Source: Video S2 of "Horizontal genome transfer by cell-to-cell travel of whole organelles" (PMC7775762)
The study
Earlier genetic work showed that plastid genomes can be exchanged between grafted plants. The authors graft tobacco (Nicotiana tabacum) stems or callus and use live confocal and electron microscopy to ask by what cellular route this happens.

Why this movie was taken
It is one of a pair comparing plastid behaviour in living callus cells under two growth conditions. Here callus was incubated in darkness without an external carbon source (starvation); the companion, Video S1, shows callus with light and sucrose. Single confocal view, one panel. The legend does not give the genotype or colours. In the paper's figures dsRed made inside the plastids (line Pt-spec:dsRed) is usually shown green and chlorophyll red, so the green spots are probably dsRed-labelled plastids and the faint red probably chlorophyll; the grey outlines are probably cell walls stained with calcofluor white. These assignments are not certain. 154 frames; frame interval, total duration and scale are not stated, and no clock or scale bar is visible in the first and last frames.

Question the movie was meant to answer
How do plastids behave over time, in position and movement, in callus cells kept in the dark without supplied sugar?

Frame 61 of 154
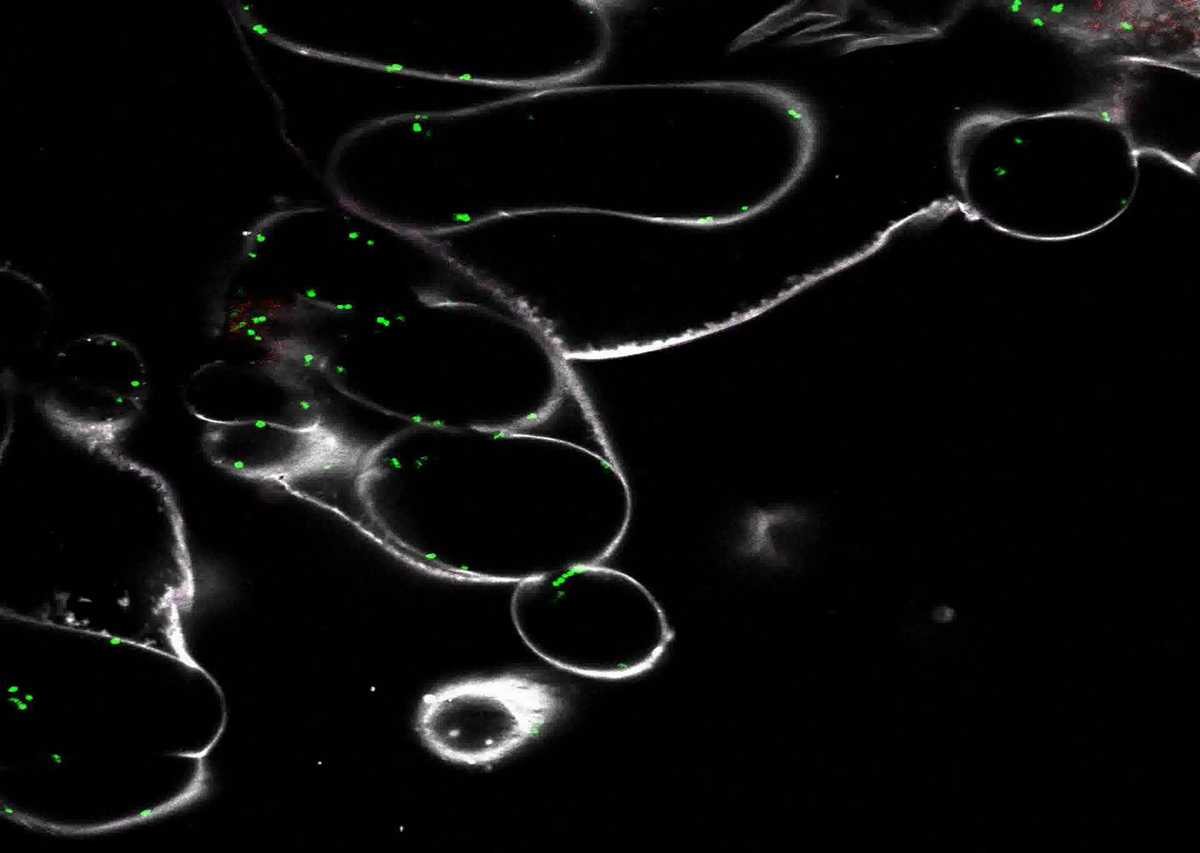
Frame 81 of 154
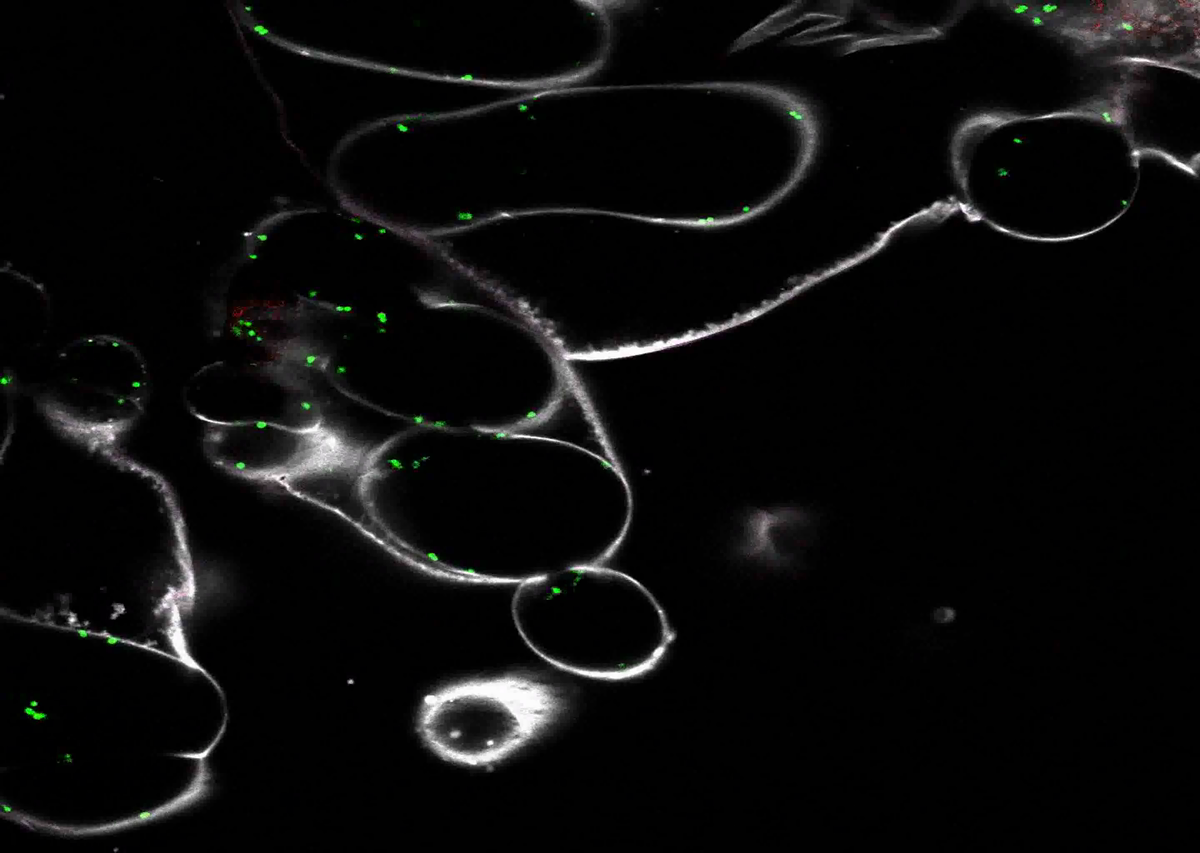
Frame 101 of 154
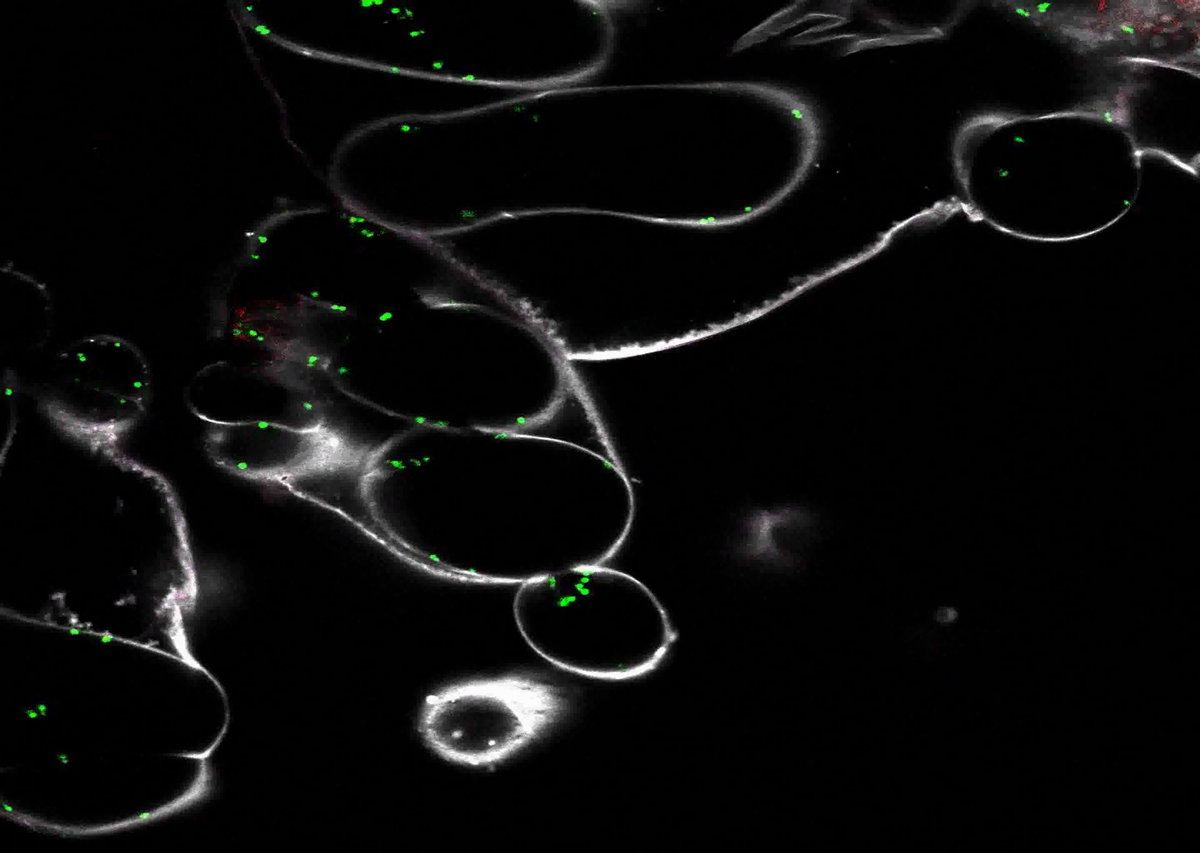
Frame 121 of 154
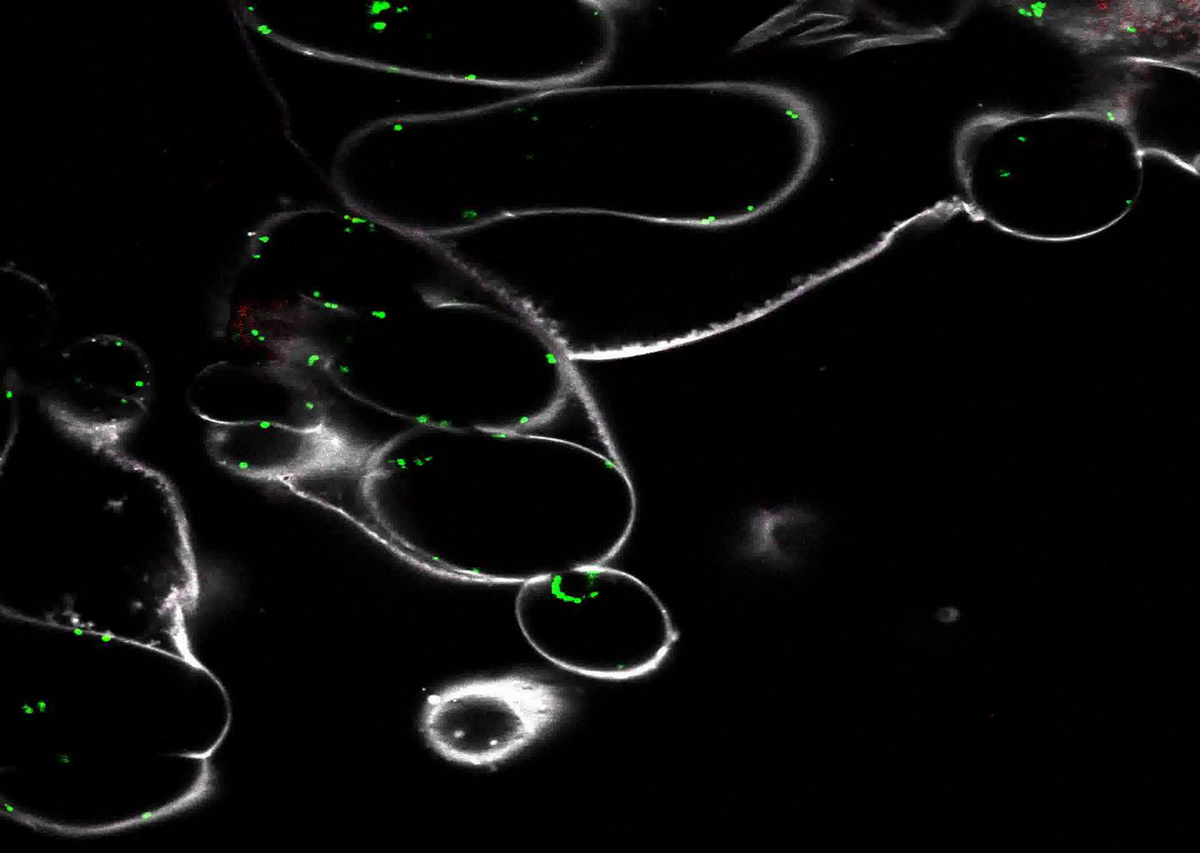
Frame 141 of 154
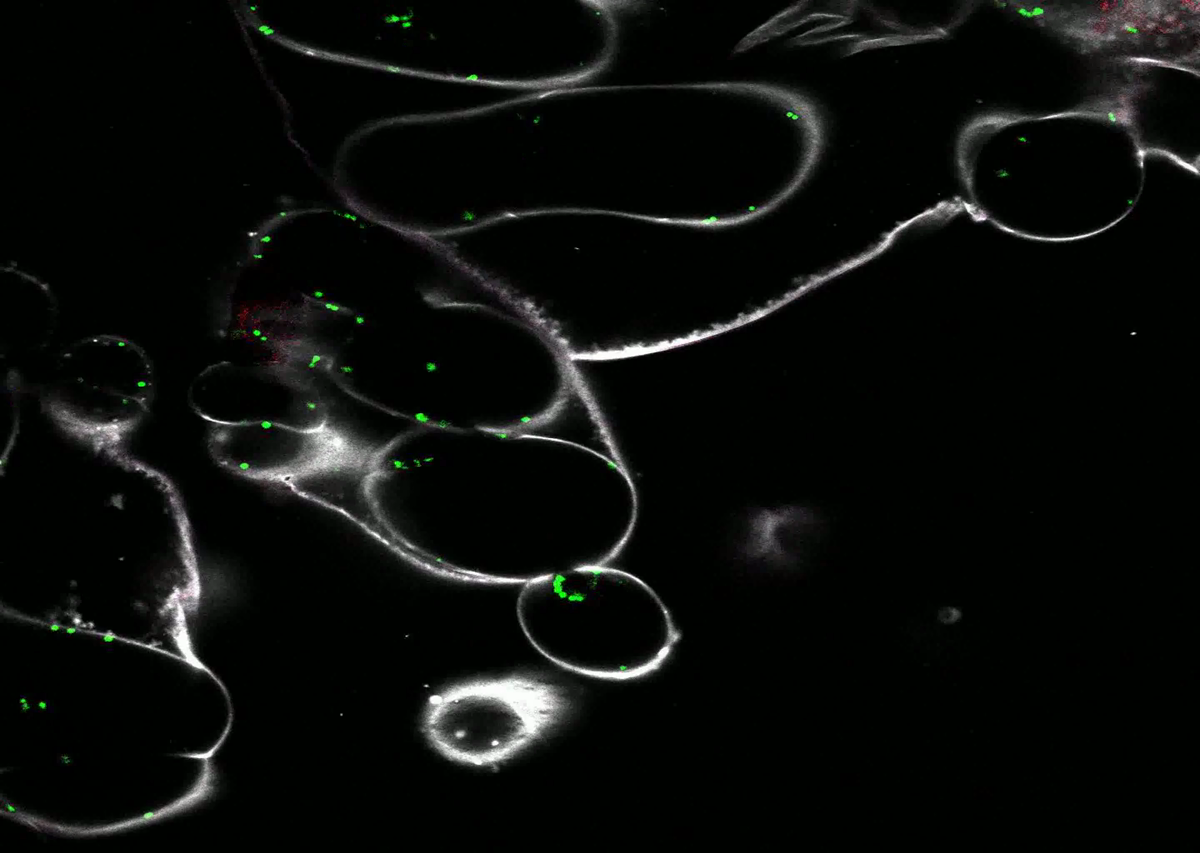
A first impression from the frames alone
A row, a clump and then a beaded cup of plastids look like successive sections through one shell, probably a nucleus moving through the focal plane at the contact wall. Seen: plastids form a straight row reaching inward from the contact (about 53-70), nearly vanish (79-81), return as one compact clump at about the inner end of the former row (84-92), then build a curved, beaded arc around a rounded unlabelled space against the contact wall (97-136), which later thickens (141-154). The cell wall barely changes meanwhile. Inference: a single plastid-covered body, such as a nucleus with perinuclear plastids, that rises, rolls or migrates through the section would give this order without any large change in plastid number. Established: plastids often gather around plant nuclei, and nuclei move toward wounds and some contact sites. If so, starvation-linked motion here is partly carriage of a whole nucleus-plastid assembly to a contact, rather than separate plastid transport. No nucleus is stained, so this stays a hypothesis.

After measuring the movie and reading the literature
A plastid cup shifts and turns as one
In one sugar-starved tobacco callus cell, plastids go from a row to a clump to a beaded cup around an unlabelled space, and while the cup forms five out of five tracked plastid beads on its three sides shift together, as if carried on one body that may be the nucleus, although no nucleus is stained.

This is one event in one cell. No nucleus is stained and there is only one focal plane, so the identity of the central space and any movement in depth are inferred. The idea of a single sphere rising through the plane on a fixed axis failed its test: the clump appears on the later rim, and the row near the later centre.

The described pixels are there. A row of plastids fades, a clump brightens some seventy-fold within three frames with no approach in the plane, row and clump line up, and by about frames 98-106 a beaded cup encloses a dark space against the wall. Other plastids stay in view at the usual rate, so the microscope did not jump.

What decides between transport of a whole and rearrangement of parts is whether plastids on different sides move together. At frames 100-104 they do: 5 of 5 beads on the left, bottom and right move to the right, and a shift plus a turn of about 13 degrees reduces the residual from 11.4 to 1.9 px. Afterwards the cup stays in place. This supports carriage on one body for that step. The window was picked after the fact, the beads were linked by eye, and the fit is not exactly rigid.

Evidence against extends to the rest of the sequence. Before frame 100 the sectors do not move together. Visible plastid area grows fourfold and new beads appear on the left. The earlier row is as straight as it is curved, and the paper's fig. S4A shows straight beaded chains in starved callus, so it need not be a section of a shell.

Is the body a nucleus? Fig. 9B, in the same line and treatment, shows plastids ringing a large SYBR-stained body of similar relative size. That makes it likely, not shown.

The contact is not shown to matter. Its wall is weakly stained before the cup exists, and a similar static cup lies against an apparently free wall in Video S1. A difference between starvation and sugar cannot be claimed from these movies.

The source paper reports single mobile plastids and prints the ring as a still; the passages searched do not discuss such assemblies. Plastids moving with nuclei are known from leaf epidermis. What remains is one plausible, unmarked instance in starved callus. A nuclear marker with fast z-stacks would settle it.

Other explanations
1) Plastids rearrange around an already present, still nucleus (about 25%). For: new beads on the left, 4-fold area, uncoordinated motion before 100, local shuffling and break-up by 146-154. Against: the joint step of 5 of 5 beads.
2) Slow focus drift or settling of the cell (about 10%). For: inner area +5%; only 18 of 66 spots chained through the movie, though plastid motion also lowers this. Against: retention of 0.91 over 92-106, and a sideways step in 4 frames after wall registration.
3) A vacuole lobe, or cytoplasmic strands or streaming that carry neighbouring plastids, without a nucleus (about 20%, overlaps with carriage). For: no marker in the space; straight chains are ordinary; streaming could move neighbours together. Against: Fig. 9B ring around a DNA-stained body; a cup on three sides that then stops.
4) Gathering at a wall pore (under 5%). For: weakly stained contact. Against: weak from the start, no crossing seen in the crops, similar S1 cup against an apparently free wall. Poor stain access is enough (inference).

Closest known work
Nearest: PMC5498514 (passages opened), plastids anchored to moving nuclei in Arabidopsis epidermis, coupled movement with nuclear marker and z-stacks. Same: plastids carried with a nucleus. Differs: leaf epidermis, no starvation. What is left as new: one unmarked instance in dark, sugar-free tobacco callus, with a joint shift and turn.
PMC7775762 (source, passages and figures opened): same tissue and treatment, still image of a ring around a SYBR-stained body (Fig. 9B), no dynamics.
PMC4911103 (passages opened): plastids attached to nuclei drive the blue-light nuclear avoidance movement; differs in stimulus and tissue.
PMC7209948 (passages opened): review of plastid-nuclear complexes, including ordered arrangements around tobacco epidermal nuclei.
PMC5815851, PMC10632781 (search abstracts only): perinuclear chloroplast movement or clustering in immunity or on OMP24 overexpression.

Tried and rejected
A first region count was placed too low and not used. Unbounded circle fits before frame 98 diverged and were replaced. A sphere rising on a fixed centre was rejected from the order of positions. A lasting rotation after 104 was not found; the turn is limited to 100-104. Interior grey level is confounded by beads passing over the patch. Pore opening, focus jump and repeated frames were rejected. Contact-wall preference cannot be tested with so few cups. In a check the S1 and S2 overlaps used different green masks and sizes, so they are only indicative.

